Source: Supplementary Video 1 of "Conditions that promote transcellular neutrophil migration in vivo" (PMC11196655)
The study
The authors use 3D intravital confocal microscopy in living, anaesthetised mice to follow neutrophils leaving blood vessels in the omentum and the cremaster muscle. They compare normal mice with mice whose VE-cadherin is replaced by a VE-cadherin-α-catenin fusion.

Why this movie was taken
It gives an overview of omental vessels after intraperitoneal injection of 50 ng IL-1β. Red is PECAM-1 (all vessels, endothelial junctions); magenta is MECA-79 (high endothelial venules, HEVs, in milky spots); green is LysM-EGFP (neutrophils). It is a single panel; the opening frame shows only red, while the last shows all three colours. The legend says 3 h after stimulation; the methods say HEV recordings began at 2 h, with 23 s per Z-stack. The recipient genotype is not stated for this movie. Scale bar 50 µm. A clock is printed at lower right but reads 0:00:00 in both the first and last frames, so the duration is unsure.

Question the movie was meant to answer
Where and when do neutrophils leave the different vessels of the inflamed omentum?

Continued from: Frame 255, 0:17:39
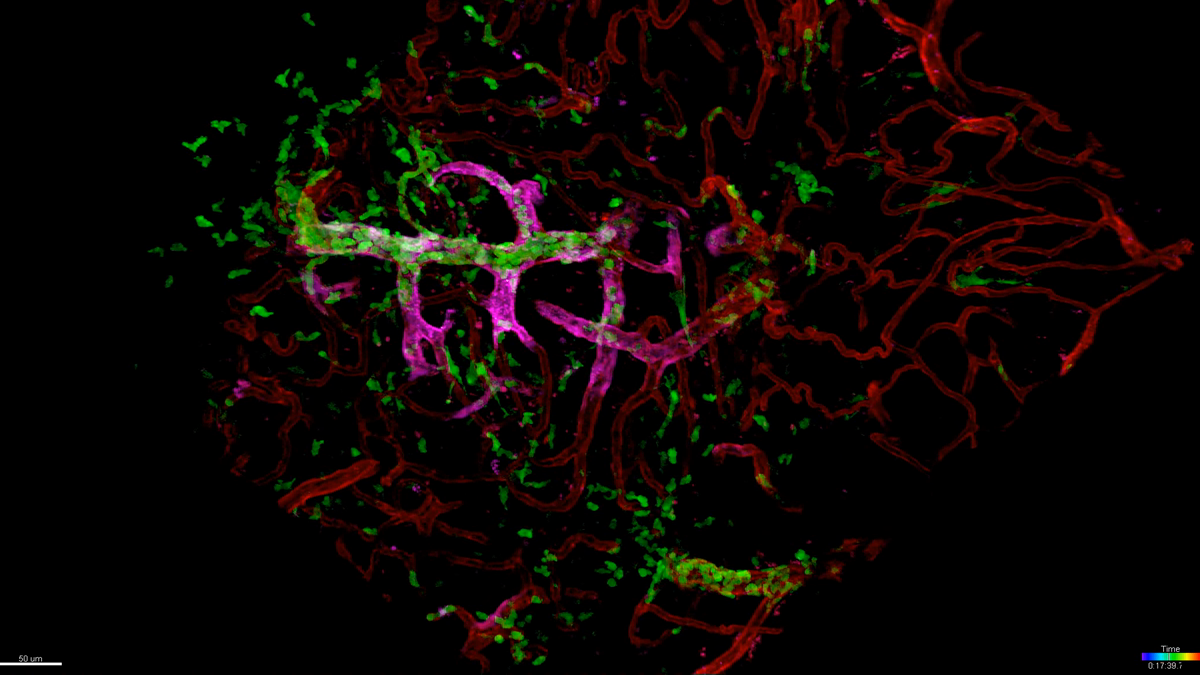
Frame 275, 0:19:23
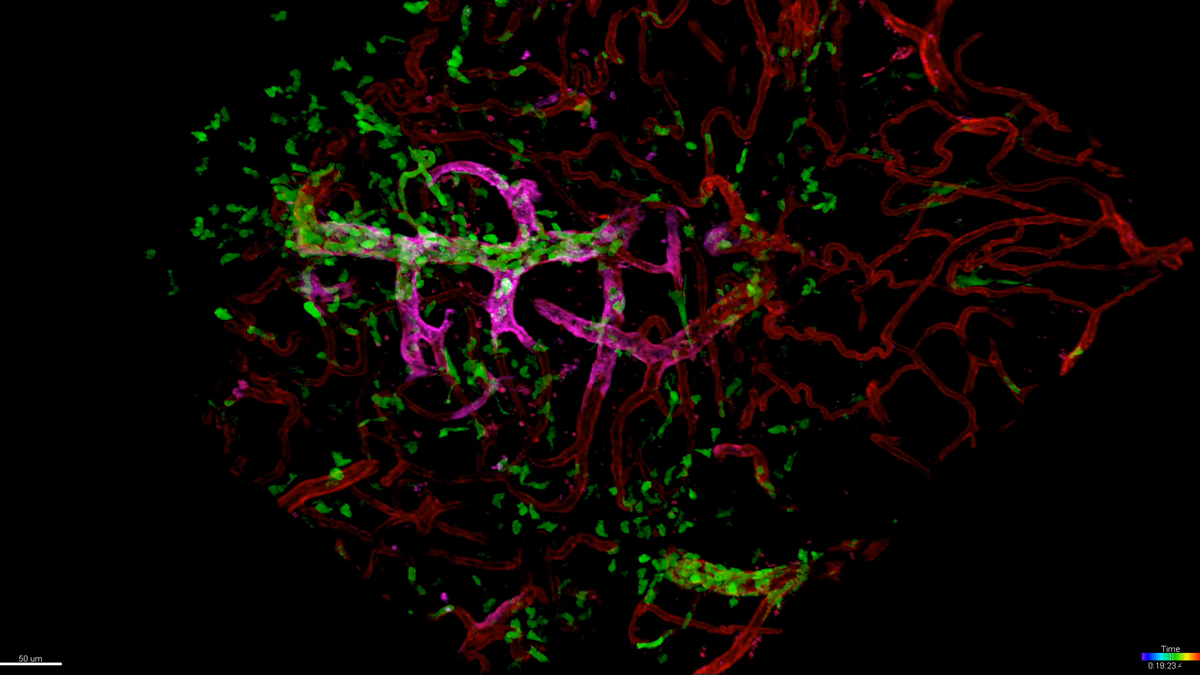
Neutrophils beyond the HEV trunk have scattered again, so the curved stream I described was short-lived and does not show a stable chemokine path. Cells farther out are mostly separate, while those hugging the outside of the crowded end form a slightly fuller layer; the trunk remains packed. Likewise, the tight cluster beyond the partly MECA-79-negative venule has loosened instead of growing, which argues against a swarm; swarms elsewhere typically keep recruiting cells.

At the arch's tip, neutrophils fill the capillary's narrow loop and both arms, one reaching the trunk. Rod-shaped cells also lie along thin vessels below the trunk, as expected for neutrophils squeezed in capillaries. The arching branch has lost part of its file, whereas bright neutrophils now occupy a strongly MECA-79-positive side branch, so load shifts between HEV segments.

The ordinary venule is still filling: neutrophils cover about two-thirds of its wall, up from half, and some sit at its outer edge. Cells beyond its end are more widely spaced, consistent with migration away after exit. The change is a single step, so no crossing is resolved.

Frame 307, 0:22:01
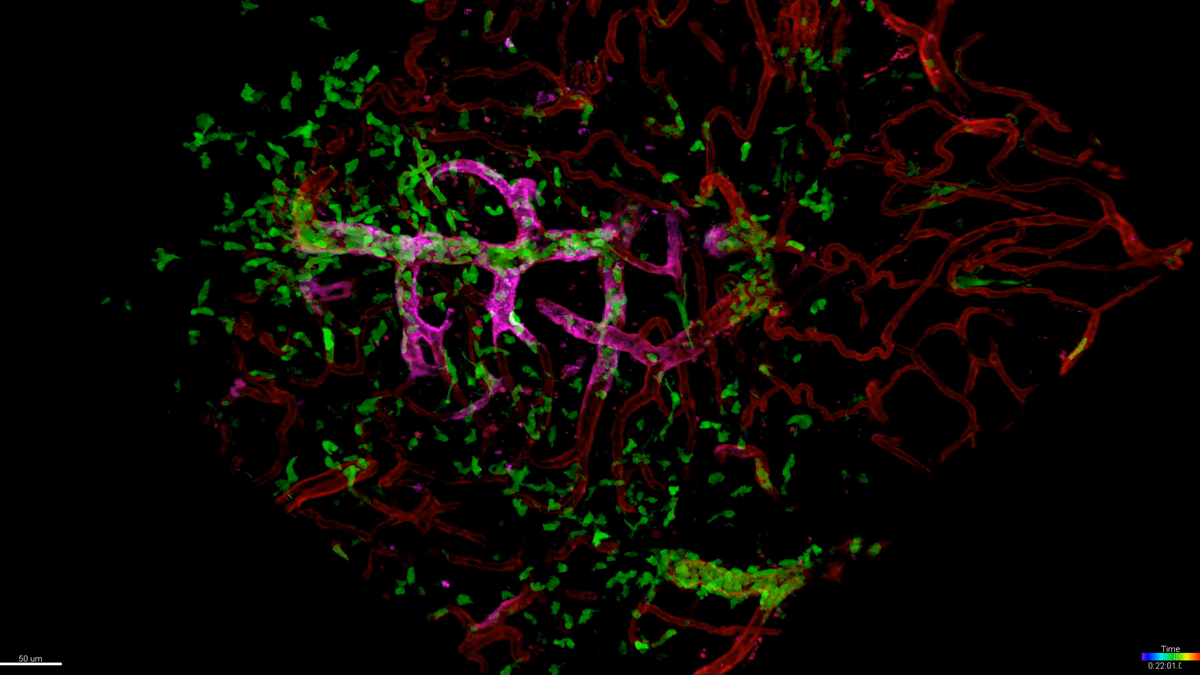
Neutrophils probably left the HEV trunk's MECA-79-poor end in a burst, the strongest evidence for exit so far. By about 20:13 many rounded cells formed a collar just outside its PECAM-1-positive wall; by 22:01 the collar had opened into separate, often elongated cells fanning outward. The area they cover right beside the wall first rises by about a third, then falls by a similar fraction as more cells appear farther out. This order fits crossing, a pause beneath the endothelium or among pericytes, then amoeboid crawling; such abluminal pausing and crawling along pericytes is known from cremaster venules (PMC9672103). Arrival from nearby tissue could have built the collar too, but the packed lumen and later spread favour exit. The fan has no single direction, so chemokine probably surrounds this segment. Whether cells crossed junctions or endothelial bodies stays unresolved.

In a strongly MECA-79-positive side branch, a bright neutrophil probably moved roughly 20–30 µm farther from the trunk, as crawling along the lumen would allow. The ordinary venule reaches about 80% coverage while more cells occupy the tissue between it and the HEV network, consistent with exit there. The venule beyond the HEV network has also begun to fill, from about 13% to over 30% of its wall. The file in the looping capillary at the arch's tip persists.

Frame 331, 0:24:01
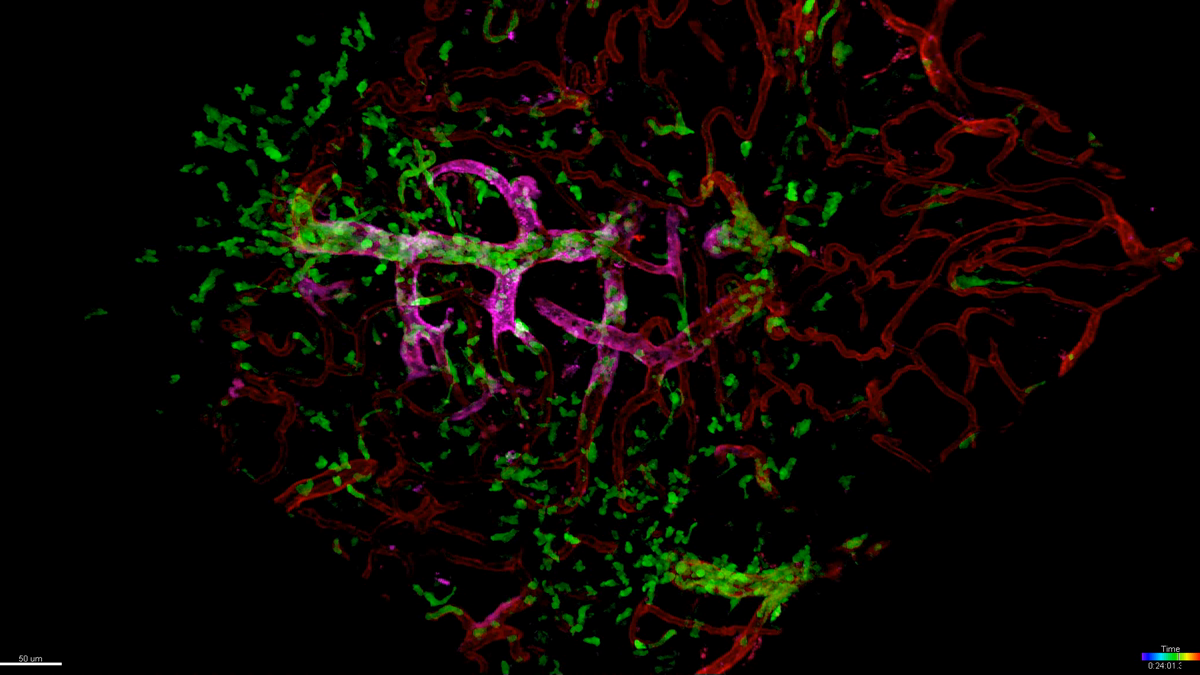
Neutrophils that probably left the HEV trunk's MECA-79-poor end are moving deeper into the tissue. More lie in the outer part of the fan, farthest from the trunk, while the layer beside the bare wall stays about as full. Amoeboid crawling therefore continues and exit may still be topping up the inner layer. The trunk remains well filled, so neutrophils are still held there.

The ordinary venule now has its own collar: many neutrophils protrude beyond its PECAM-1-positive wall, especially on the side facing the HEV network, and the tissue there is fuller. With the vessel already lined, this is good evidence for exit without HEV sugars, although cells converging from the HEV side could add to the crowd. The smaller vessel that joins it has also begun to fill.

The venule beyond the HEV network keeps loading, with neutrophils now over about half of its wall, up from a third, while the oblique vessel near it shows more bare wall. The order is therefore the same in a second MECA-79-poor vessel: capture comes after the HEV trunk has loaded.

At the arch's tip, neutrophils still fill the looping capillary. The positions change too abruptly to follow any single crossing.

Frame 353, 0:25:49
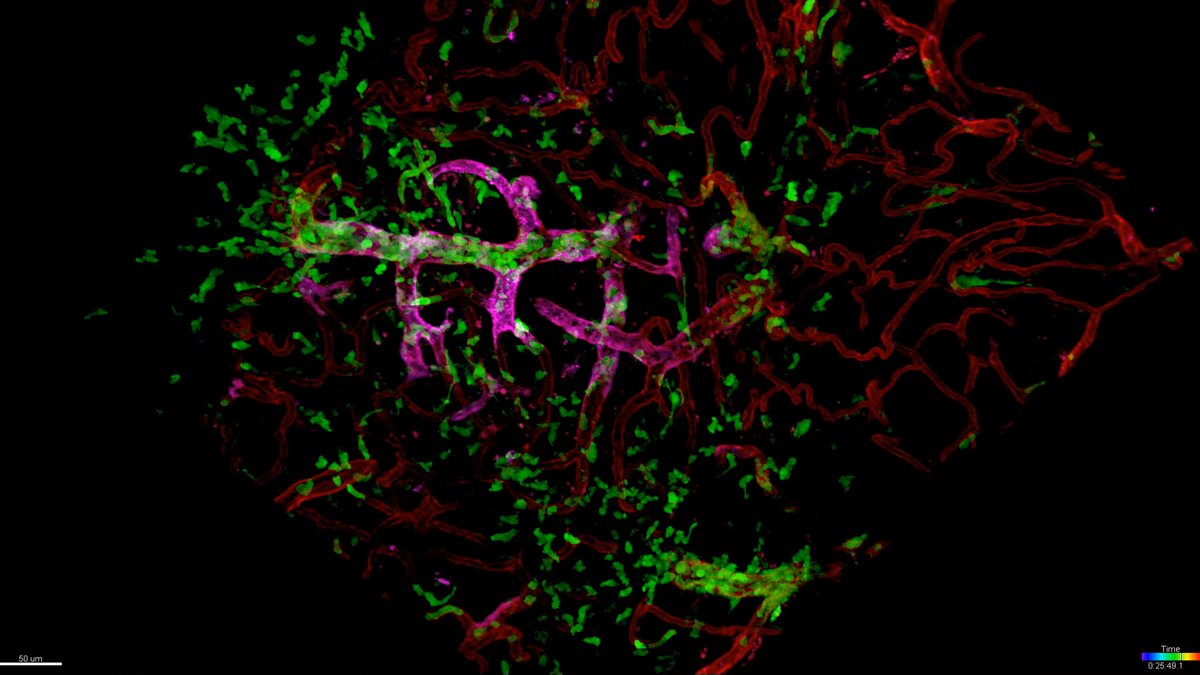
The neutrophils show no visible change over this interval, even in places where they have been most mobile. The fan outside the HEV trunk, the file in the looping capillary and the lining and collar of the ordinary venule all keep the same cells in the same positions and shapes. A simultaneous pause across separate vessels and tissue is biologically unlikely, since crawling neutrophils in other inflamed tissues typically cover several micrometres a minute. The image was held while the clock ran on, so this stretch cannot show stable adhesion, stalled exit or waning recruitment.

Like the earlier holds it lasts about two minutes, much longer than the stated 23 s per stack, so the neutrophils are sampled here only every two minutes. A crawling cell could move 10–20 µm between images, enough to cross a vessel wall and leave it unseen. My cell-to-cell distance matches and the timing of the presumed exit burst carry that uncertainty. The broader evidence still stands: neutrophils occupy both HEV and MECA-79-negative vessels, with many in the tissue nearby.

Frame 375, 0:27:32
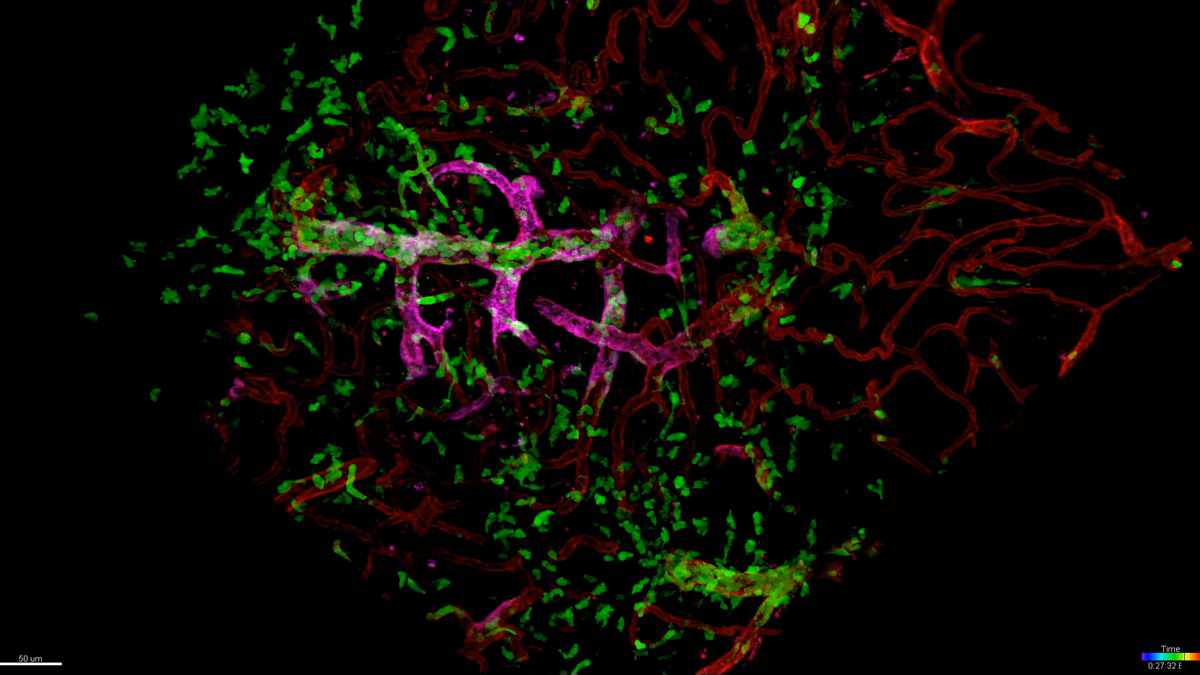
Neutrophils are moving again across the whole omentum, which confirms that the preceding stillness was a held image. Around the ordinary venule, neutrophils in the collar have begun to spread: more lie outside its HEV-facing wall, some in short, stretched files pointing away from it, while the vessel itself stays densely lined. The sequence of lining, collar and outward files mirrors that at the HEV trunk and strongly favours exit from a MECA-79-negative vessel, although no crossing is seen. The smaller vessel joining it carries more neutrophils too, and the venule beyond the HEV network stays well loaded with many cells around it.

At the arch's tip neutrophils form a smooth, branching line, with a loop in the middle, one arm extending away from the HEV and others reaching back toward the trunk. It follows PECAM-1-positive capillary walls, as neutrophils packed single file in the lumen would.

Rounded neutrophils still sit at the bare end of the trunk and the fan beyond has rearranged without emptying, so exit there may be continuing, though cells from nearby tissue could also gather. Capture and probable exit are thus spread over several vessel types, with routes unresolved.

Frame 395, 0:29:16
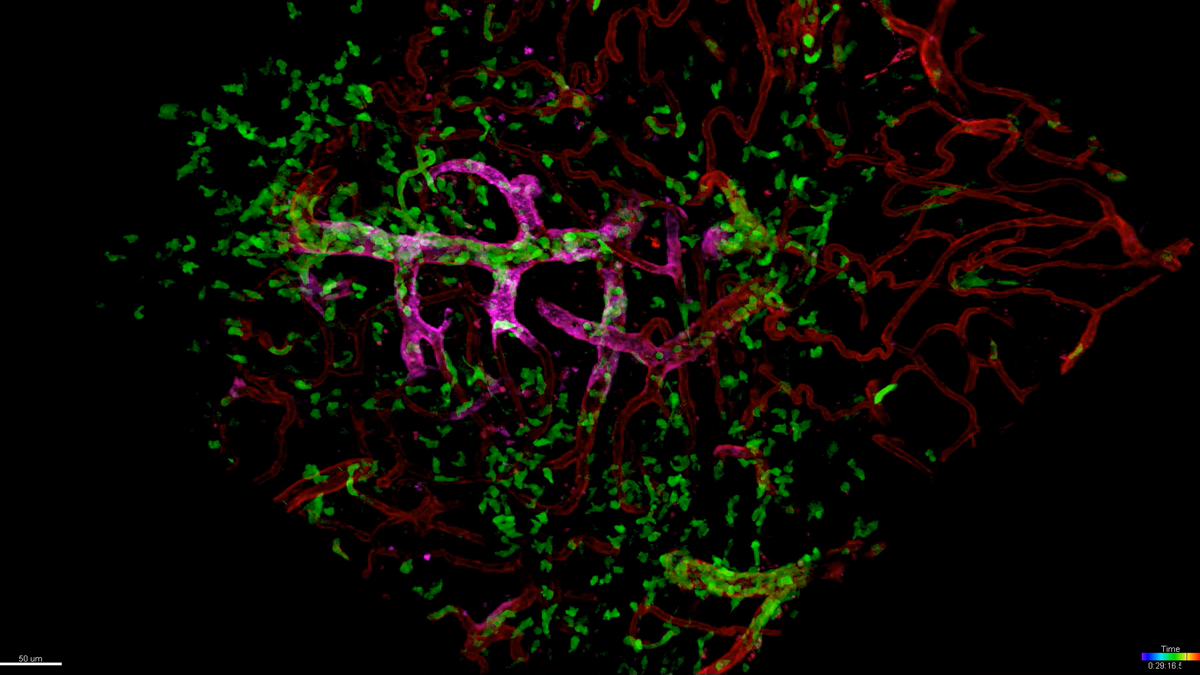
Neutrophils in the tissue between the HEV network and the ordinary venule have regrouped into smaller, more evenly spaced cells without a clear net gain, while the tissue around the venule beyond the HEV network has gained them. The ordinary venule shows slightly more bare PECAM-1-positive wall and fewer cells right outside it, as if its collar had moved on. The vessel joining it keeps filling, with neutrophils now over about 40% of its wall, so capture is spreading along connected ordinary vessels.

In the HEV trunk, more MECA-79-positive wall shows between neutrophils near the crowded end, although many cells remain. The proximal part of the nearest side branch now carries a file of neutrophils, perhaps cells crawling in from the trunk. In the looping capillary at the arch's tip, the arm leading outward has emptied while the loop and the arm toward the trunk stay filled, as traffic along a fixed vessel would allow. A bright, rod-shaped neutrophil has appeared beside a distant capillary, probably squeezed within it.

All this happened in one step before 0:28:10; the later stillness is a held image.

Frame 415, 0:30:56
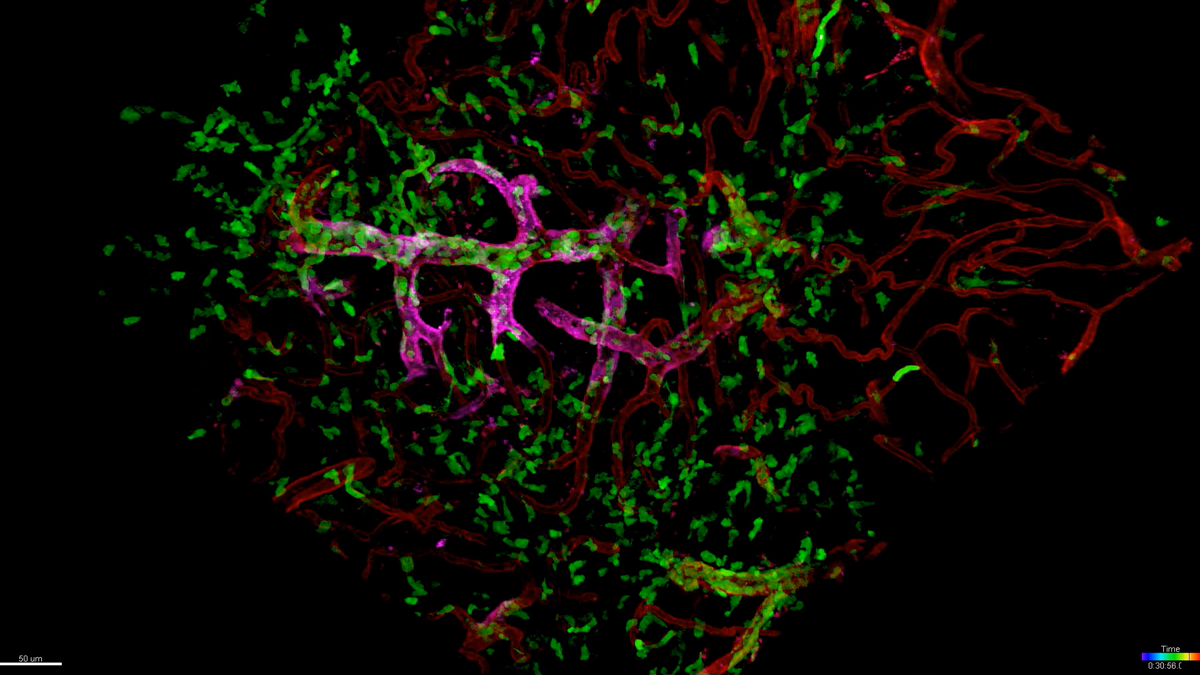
Neutrophils keep dispersing from the HEV trunk's crowded end. The outer fan has filled further, with elongated cells in loose, curved lines, as if crawling along shared matrix or vessel surfaces, while the tissue just outside the wall stays about as populated. Continued exit could be replacing the cells that move away. Since an earlier stream soon scattered, the lines need not mean a stable chemokine gradient.

At the arch's tip the file in the looping capillary is partly obscured by many separate cells in the tissue toward the trunk. Exit from the trunk, or from the capillary itself, could supply them; the file still follows the PECAM-1-positive vessel.

A bright neutrophil beside the middle side branch lies about 25 µm from the one seen before, past its strongly MECA-79-positive wall; if it is the same cell, it may have exited or entered the narrower continuation. The rod-shaped cell at the distant capillary moved a similar distance and now curves smoothly, supporting travel inside the vessel.

The ordinary venule shows more bare PECAM-1-positive wall, with cells spread just outside and more in the tissue toward the HEV network, consistent with continuing exit. The rearrangement is finished by 0:30:06, so routes remain unresolved.

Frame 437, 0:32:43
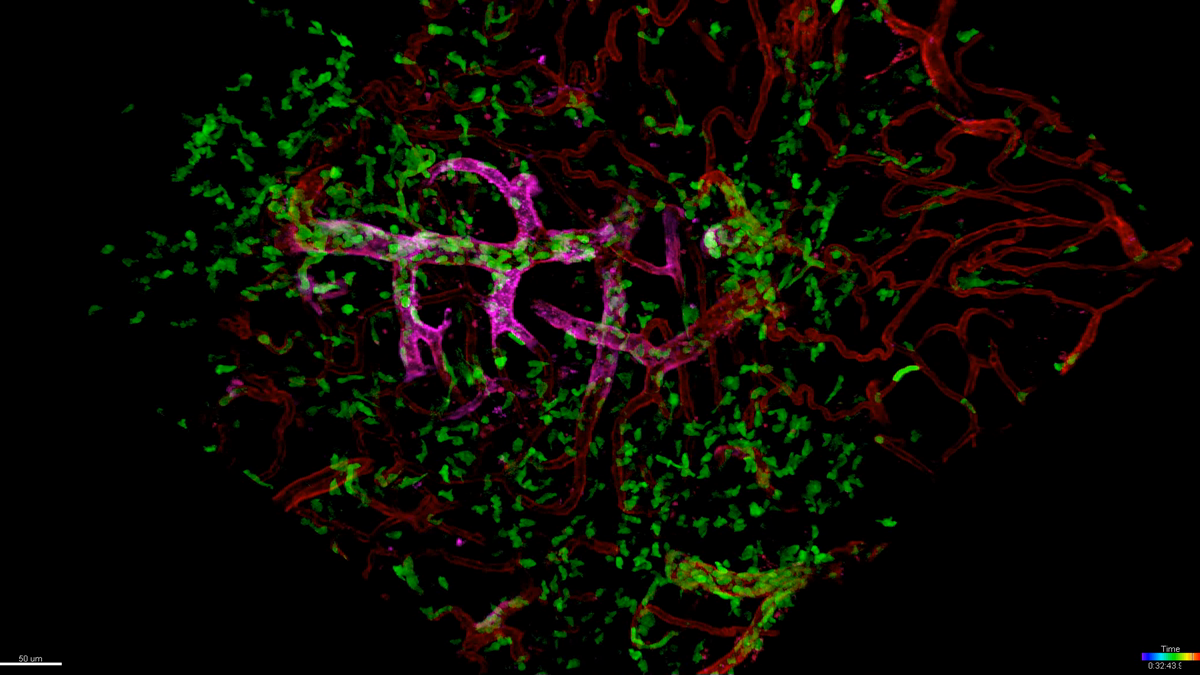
Neutrophils at the HEV trunk's MECA-79-poor end look rounded again, but most lie within its curved, PECAM-1-positive outline, and the layer just outside has thinned. This does not repeat the collar that preceded the earlier outward spread, so no new burst of exit is evident. Farther out, the loose curved lines have broken into separate cells, so those tracks were short-lived too.

In the looping capillary at the arch's tip, the loop and the arm toward the trunk stay filled, whereas the other arm is largely clear. Neutrophils also follow another thin vessel away from its base. The bright neutrophil beyond the middle side branch shifted only about 10 µm, and another remains along that branch's other fork. The rod-shaped cell in the distant capillary scarcely moved, suggesting that it crawls intermittently or has lodged.

Neutrophils have newly filled a short MECA-79-positive segment beside the partly negative venule, while the oblique vessel shows more bare wall. The ordinary venule stays lined, and more cells again lie just outside its HEV-facing wall. Everything changed by 0:32:10, then held, so routes remain unresolved.

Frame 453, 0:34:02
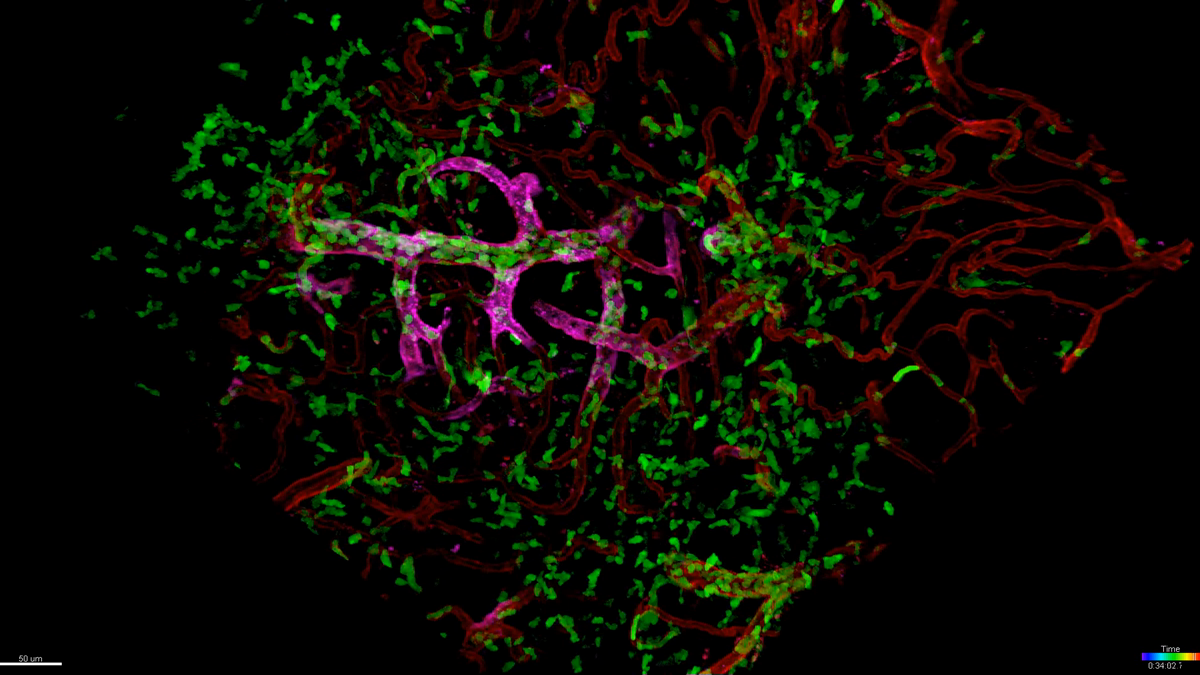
Neutrophils in the tissue between the HEV network and the ordinary venule have regrouped rather than built up: the fairly even spread has become small clumps, including one row of touching cells, with barer gaps between them. Brief chemokine exchange between neighbours or shared matrix could draw them together, but earlier clusters loosened, so I would not call this swarming. Around the venule beyond the HEV network the tissue does gain cells.

Traffic inside vessels also shifts. More neutrophils file along the HEV branch running down from the trunk, with elongated cells reaching its MECA-79-poor continuation, as luminal crawling would predict. The oblique vessel gains scattered cells, while a small MECA-79-positive segment near the ordinary venule has largely emptied. The trunk and ordinary venule stay lined but expose more wall, so their load is easing.

The bright neutrophil in the middle side branch's fork and the rod-shaped cell in the distant capillary keep their places while neighbours rearrange, favouring firm arrest or lodging. At the arch's tip the capillary's loop is still filled, and cells have re-entered the arm that was clear. No crossing is resolved.

